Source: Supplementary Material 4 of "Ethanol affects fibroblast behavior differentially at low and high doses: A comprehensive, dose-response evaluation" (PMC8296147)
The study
The authors expose NIH 3T3 mouse embryonic fibroblasts to a wide range of ethanol concentrations, 0.005 to 10 % (v/v), and measure cell activity, mitochondria, cytoskeleton, stiffness and live behaviour.

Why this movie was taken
It is the untreated control of a set of four time-lapse movies; the other three show cells given 0.01, 1 or 3 % ethanol. Cells were grown in a 24-well plate and filmed unstained, in differential interference contrast (DIC), with a 10x objective (NA 0.45). There are no fluorescent markers; grey levels are optical contrast only. Single panel. One image every 15 min; the text says 22 h in total, but the clock printed at top left runs from 0 h to 23 h. Scale bar 100 µm.

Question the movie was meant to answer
How do fibroblasts without ethanol look and behave over about a day (shape, spreading, movement, number, survival), as the baseline against which the ethanol-treated cells are compared?

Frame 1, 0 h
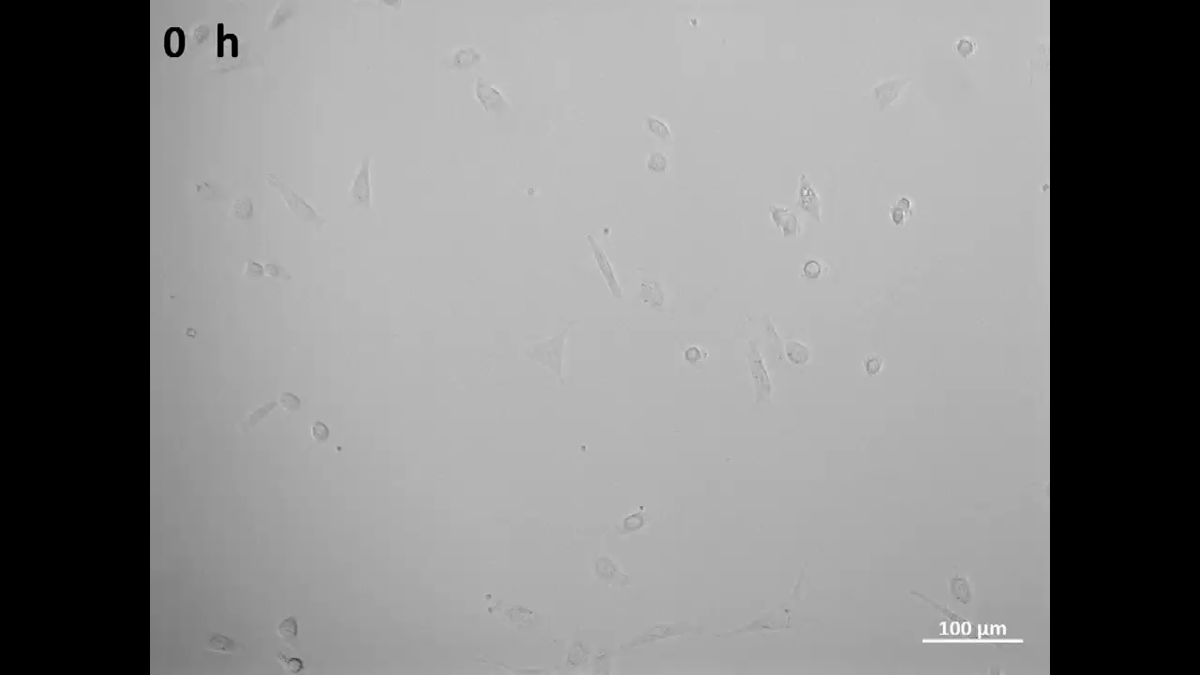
NIH 3T3 fibroblasts are mouse connective-tissue cells that live attached to a surface. Integrins grip proteins adsorbed on the plastic, actin polymerisation pushes thin lamellae outward, and myosin contraction pulls the body along and retracts the rear, so spreading, polarity and crawling all depend on one adhesion-cytoskeleton system and the mitochondrial energy that feeds it. In other work these cells double in roughly a day when sparse and slow as they crowd. Ethanol could disturb membranes, mitochondria or the cytoskeleton; this untreated well shows what shape, movement, division and survival look like without it.

At 0 h the population is sparse, with some forty cells over nearly a millimetre and wide free substrate between them, so contact should hardly restrain movement or growth. Their adhesion states are mixed. Some cells are spindle-shaped or triangular with drawn-out tails, and so thin that they give little DIC contrast, which indicates firm spreading and polarity. Others are small and compact, and several are round and sharply outlined: probably still spreading after plating, though a single frame cannot exclude mitotic or dying cells. In the close-up, two compact cells touch end to end, possibly recent daughters or merely neighbours. The smallest dark specks are probably debris.

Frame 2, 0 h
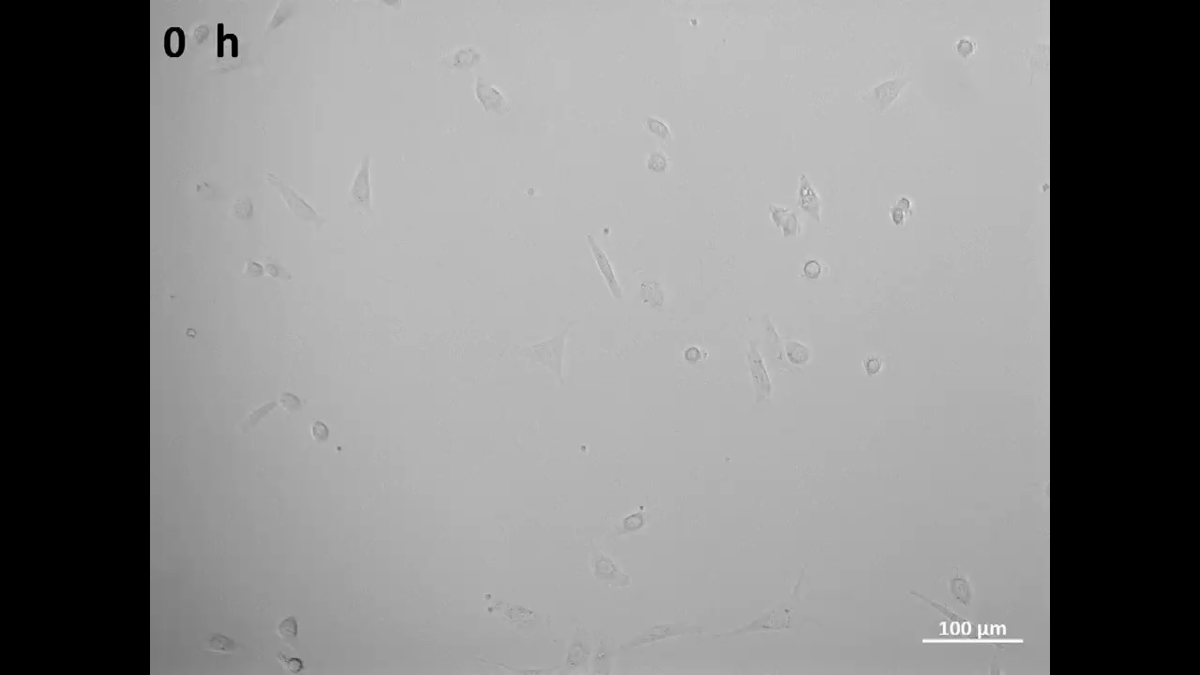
The fibroblasts cannot have changed here, because this is the same image shown a second time. Spindle-shaped, triangular and rounded cells all keep their positions and outlines, the compact cells that touch end to end are still together, and the clock still reads 0 h. The fine texture that appears in the thin triangular cell and a few neighbours is a gain in image sharpness, not new lamellae or ruffles.

In other work, 3T3 cells on open plastic crawl roughly ten to a few tens of micrometres per hour, so a real 15-minute step should bring only a few micrometres of movement. The stillness therefore says nothing about whether the cells are motile. It also leaves the round cells undecided, since cells still spreading, dividing or dying can look alike until they flatten, split or break up.

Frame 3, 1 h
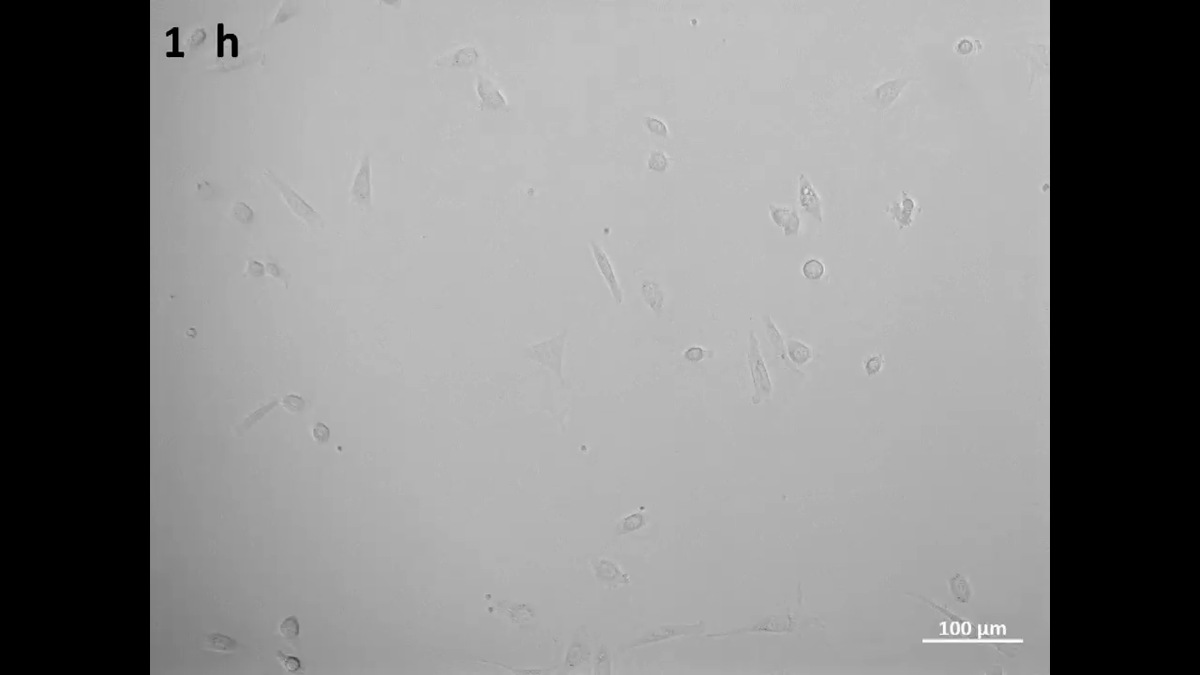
In this first 15 minutes (the clock counts the hour in progress, so it already reads 1 h) the fibroblasts are remodelling their edges while their bodies hardly travel. Most centres move only a few micrometres. The clearest change is in the compact two-part cluster in the close-up: one part has spread into a ragged, many-pointed outline, while a rounded body remains against it. Actin-driven protrusion in several directions, before a single front is chosen, would produce this, and at this speed. Two daughters re-spreading after division, or two neighbours attaching, fit equally well. Blebbing is less likely but not excluded.

Elsewhere, a round cell near the middle has become oval, and the ragged cell above it has drawn into a more tapered shape, so at least some compact cells are alive and gaining polarity. A spindle cell lengthens nearby, and the thin triangular cell reshapes its margins. By contrast, the round cell below the cluster stays spherical and looks slightly larger and smoother. It may be entering mitosis or simply not spreading; its next hours should tell.

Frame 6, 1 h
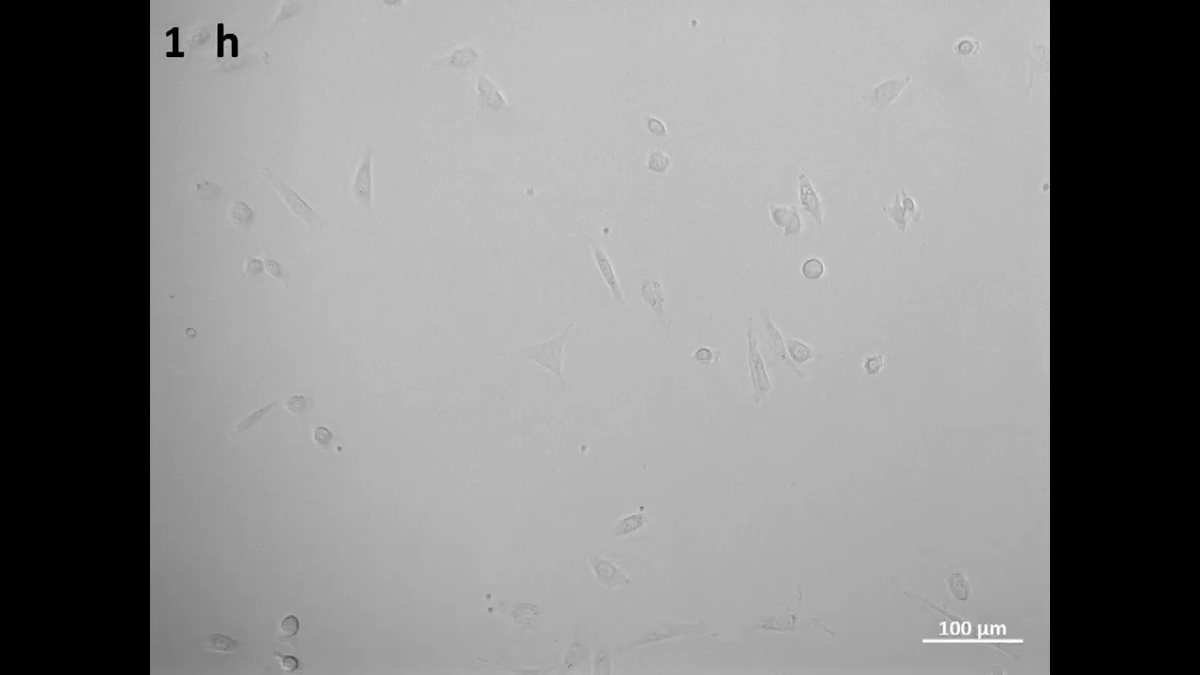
The fibroblasts are turning irregular edge activity into fewer, more directed protrusions within another 15 minutes. In the spreading two-part cluster, many small points have given way to a few broad, angular extensions, so the cells are establishing attachments. This favours spreading over blebbing, though not whether they are sisters. Probably actin growth persists where integrin adhesions hold, while the rest of the edge withdraws.

The small compact cell left of the three grouped cells has shifted about 10 µm toward them, with a short process on its advancing side: the clearest body movement so far. Near the lower edge, the middle of a polarised cell's long process fades from view, but its tip stays where it was, so the process has probably thinned under tension instead of retracting.

The smooth spherical cell has not spread or split. Mitosis remains plausible. A pear-shaped cell at the lower left has also rounded up, perhaps preparing to divide or simply loosening its grip.

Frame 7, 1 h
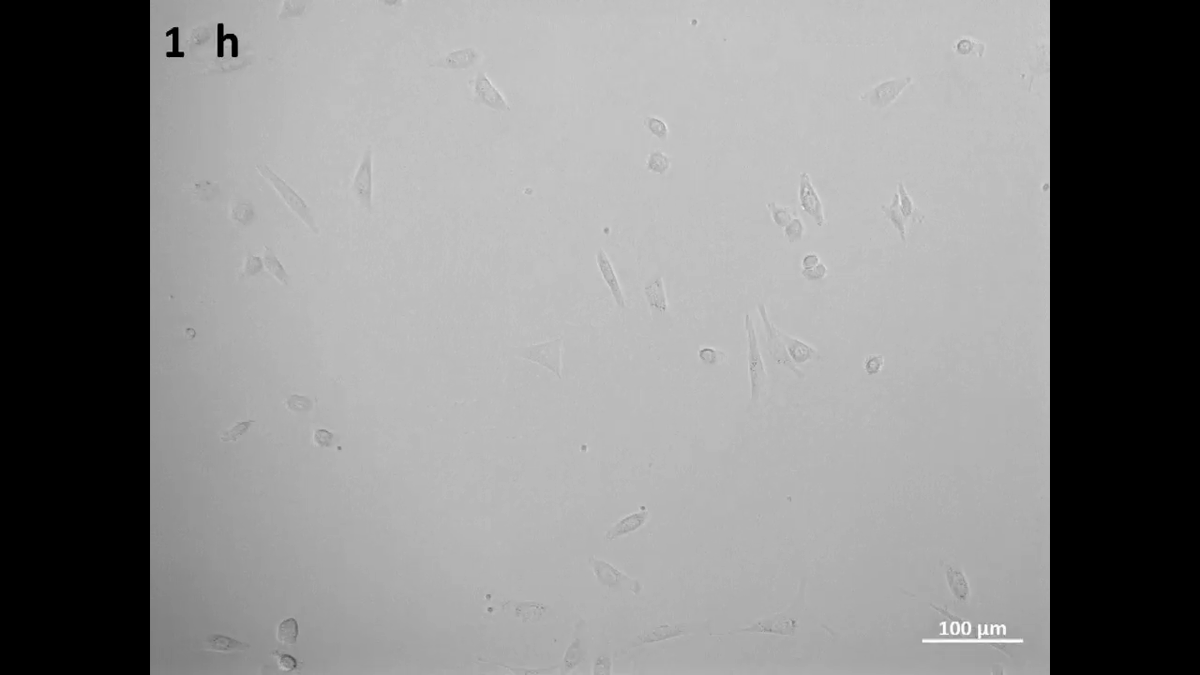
The smooth spherical fibroblast has divided, which settles its earlier ambiguity: it was in mitosis. Within 15 minutes a sharp cleft has split the sphere into two touching bodies. In other work, an actomyosin ring makes this furrow after the chromosomes separate, and daughters then rebuild adhesions to spread. Here the lower daughter is already broader and angular while the upper stays rounder, so re-spreading has probably begun unevenly. A thin intercellular bridge could still join them, but would not be resolved.

The two-part cluster to its upper right has become two tapered cells lying side by side. This new division makes a sister origin more plausible for them, though still unproven. The broad cell to the upper left now looks like two compact bodies, from division or from overlapping neighbours coming apart.

Elsewhere, a spindle cell at the left shortens and a central cell loses its tail, consistent with rear retraction. The rounded cell at the lower left has lengthened again, with no cleft: it may be slackening back toward a pear shape, or elongating before it divides.

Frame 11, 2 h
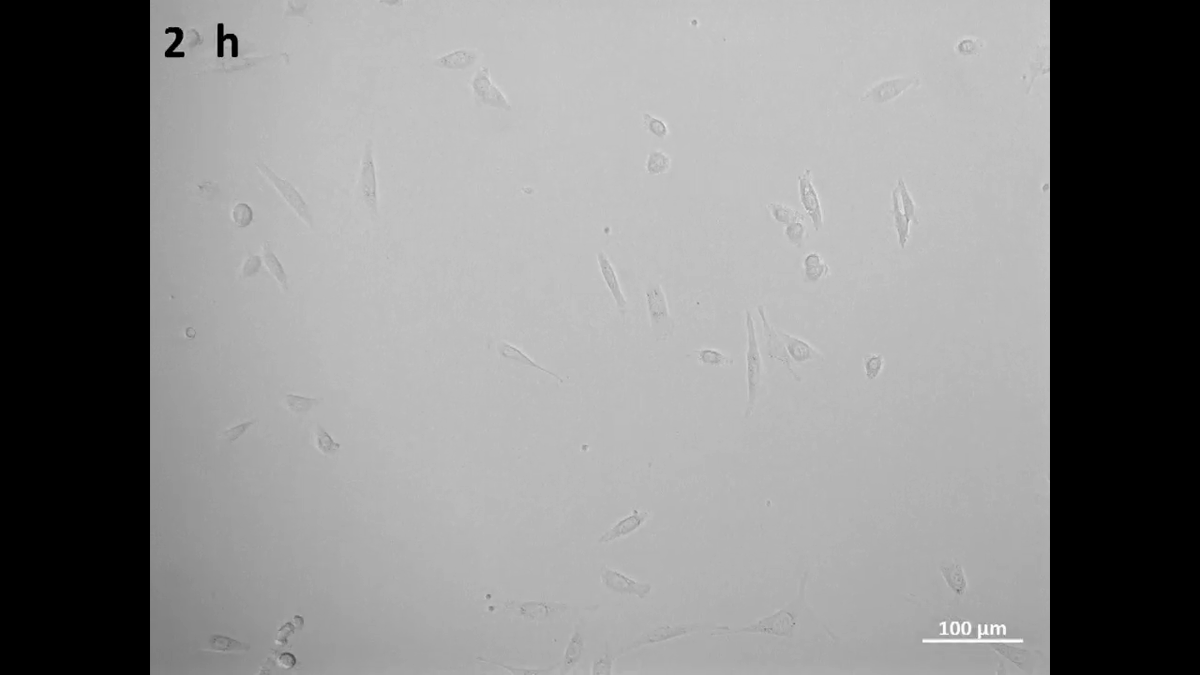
The thin triangular fibroblast has converted its broad, flat spread into polarised movement within half an hour. It gives up one corner, the body draws together and shifts about 25 µm away from the remaining far corner, which stays anchored at the end of a long, thin tail. Probably myosin contraction peels off the weaker adhesions while the old rear corner still grips. This is the clearest displacement so far.

Near the left edge, a flat, faint cell has rounded within about half an hour into a sharply outlined sphere. After the division already seen, mitotic entry is the likeliest reading, but only splitting will prove it. The earlier daughters still touch and have hardly spread, while the tapered pair above them has lengthened side by side.

The cell at the lower left that had rounded and then lengthened has become a chain of small, unequal round bodies. That order, rounding, elongation and then constriction, points to a blebbing cytokinesis. Apoptotic blebbing can look alike at one moment; two whole daughters or lasting fragments would separate the two.

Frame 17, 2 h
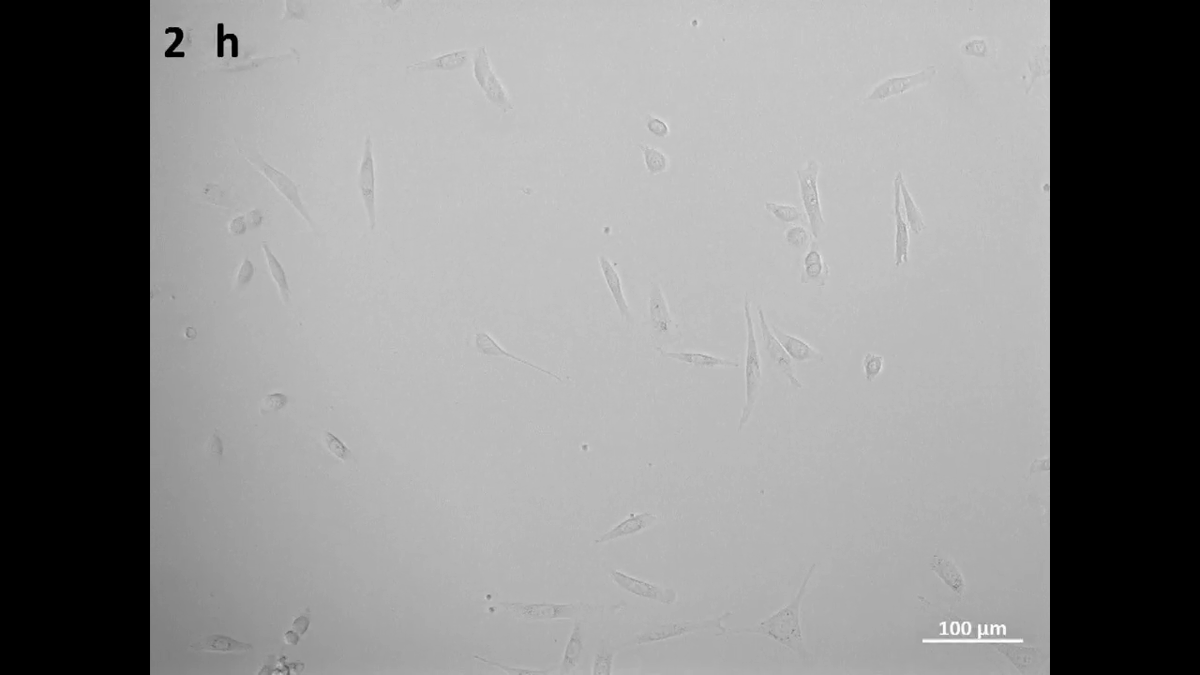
The sphere near the left edge has completed division, confirming that its rounding was mitotic entry. A cleft formed with small surface blebs around it, the lobes smoothed, and two daughters now lie side by side, still round. Blebs at this stage probably form where cortical tension pushes membrane outward as the furrow closes.

The lower-left chain of unequal bodies has resolved, in the same way, into two smooth cells with no fragments left over, so it was a blebbing division and not apoptosis. The dark sphere beside them has just become ragged and many-lobed, perhaps another division, though death remains possible.

Non-dividing cells keep polarising and moving. The long-tailed fibroblast advances its body about 20 µm while its tail tip stays put, so rear adhesion still lags behind the front. Farther left, a tapered cell stretches, then draws into a compact oval about 25 µm along, as rear release would produce. A small central oval cell extends both ends into a spindle roughly twice its former length.

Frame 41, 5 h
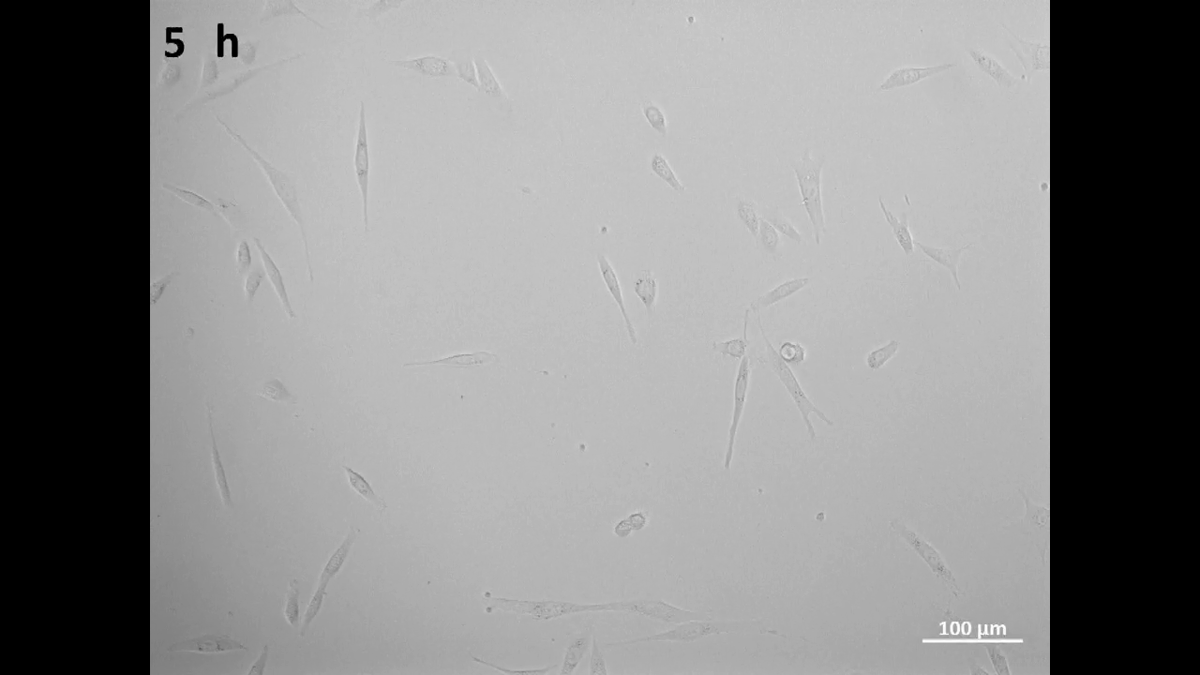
Fibroblasts are dividing, re-spreading and crawling side by side, so the untreated cycle from round to flat completes within about three hours. A tapered cell below centre rounds up, turns ragged and splits into two touching daughters. The round daughters near the left edge and at the lower left have flattened into spindles, as rebuilt adhesions would allow. The ragged lower-left body leaves no fragments, only extra spread cells, so division now fits better than death. In the central trio, a tapered cell has become a sharply rimmed sphere, probably entering mitosis.

Rear adhesions can hold so firmly that the tail tears. The long-tailed fibroblast advances its front about 50 µm while the tail thins and breaks, leaving a small residue where the tip was anchored. The front then narrows and the body returns roughly 35 µm, so polarity has reversed, probably as protrusion switches ends. The triangular cell near the lower edge narrows and crawls out of view, but its tail, some 80 µm long, is left behind. The strand stays stretched for over half an hour, then shrinks into a compact body only a few micrometres wide, so a rounded speck in this well need not be a dead cell. Two central cells touch and then part, consistent with contact inhibition of locomotion, although chance separation is possible.

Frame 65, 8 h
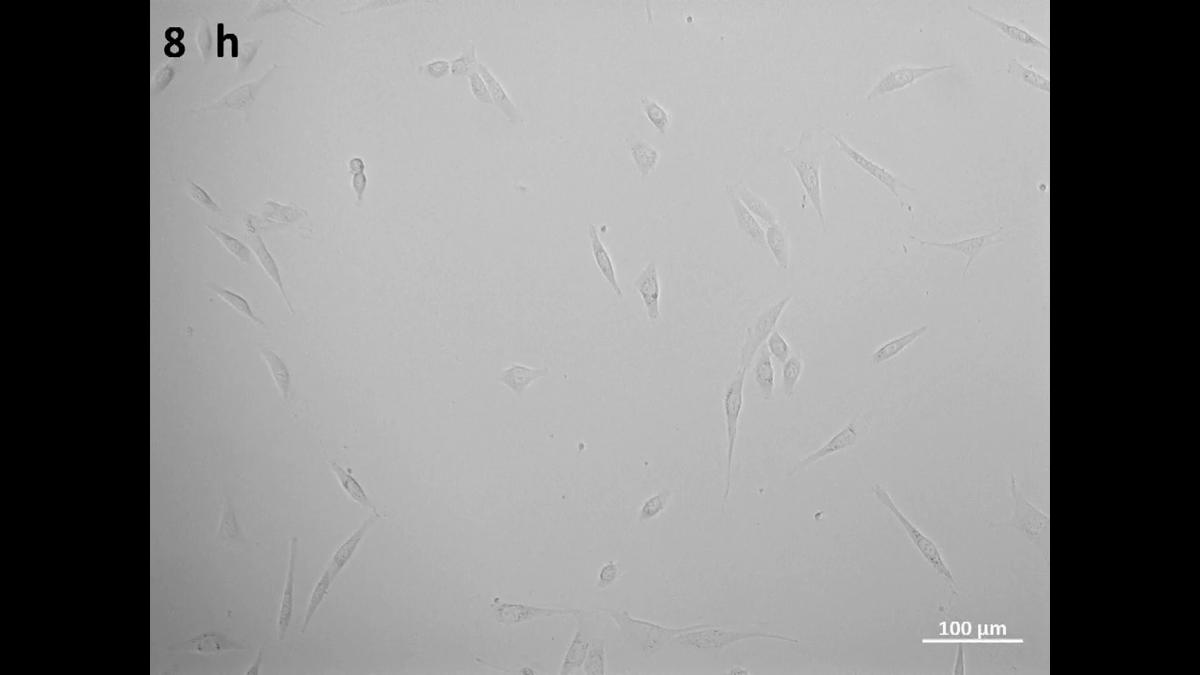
Division and crawling continue together, and the extra cells are now dispersing into open substrate. The sphere in the central trio has cleaved into two daughters, confirming mitosis. At the upper left, a long spindle draws in its ends, rounds around a remaining tail and splits within about an hour and a half. Its daughters still touch and are only beginning to lengthen. Near the left edge, a very long, thin fibroblast collapses into a sphere in about half an hour, is notched into two lobes with small blebs a quarter of an hour later, and then flattens into a faint, ragged patch. That order fits division followed by fast re-spreading, although the two daughters overlap too closely to be outlined. Near the top, another cell turns ragged and becomes two compact cells, again consistent with blebbing during division. The pair below centre has parted to about 80 µm.

Rounding does not always mean mitosis. Near the left edge, two touching, elongated neighbours both pull in to rounded bodies within a quarter of an hour and spread again over the next hour, with no extra cell, so they probably lost and regained adhesion. The compact cell at the lower left also contracts, then elongates again without visibly splitting. A horizontal spindle left of centre suddenly loses its tail and becomes compact, as when rear adhesions release under myosin tension.

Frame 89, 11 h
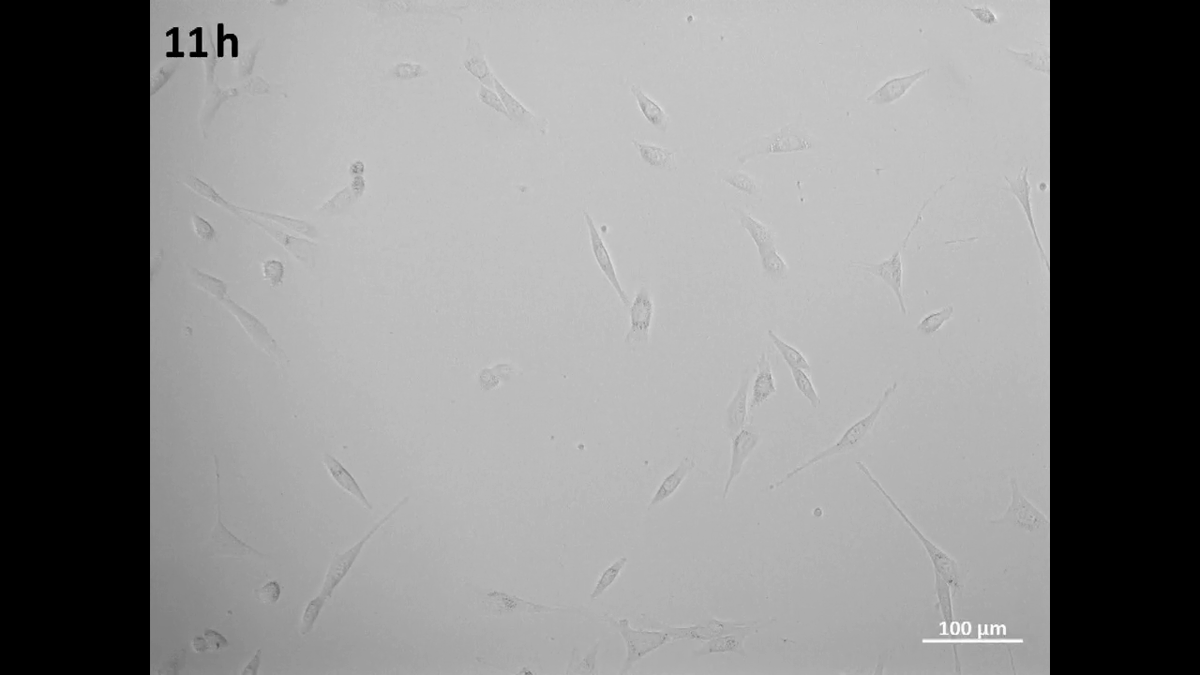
Division keeps adding cells while neighbours crawl, and one central fibroblast runs nearly the whole sequence in about an hour and a half: a diamond-shaped spread cell becomes a smooth sphere, cleaves, and its daughters are already flattening. At the upper left another cell rounds, turns ragged and re-spreads, while one near the lower left corner becomes two compact bodies.

The faint patch left by the very long cell has resolved into thin, elongated cells, one crawling about 50 µm away, which confirms re-spreading after division. That crawler meets the upper-left pair from the earlier division, whose members are still rounded, four hours after they cleaved, and now granular. The lower one has withdrawn its tail, so delayed spreading or injury are both possible. Near the left edge, one rounded cell has not visibly split after two hours, and a spindle has just collapsed into a ragged sphere of undecided fate.

At the right, a branched cell crawls away, leaving a thin strand, probably a retraction fibre still held by old adhesions.

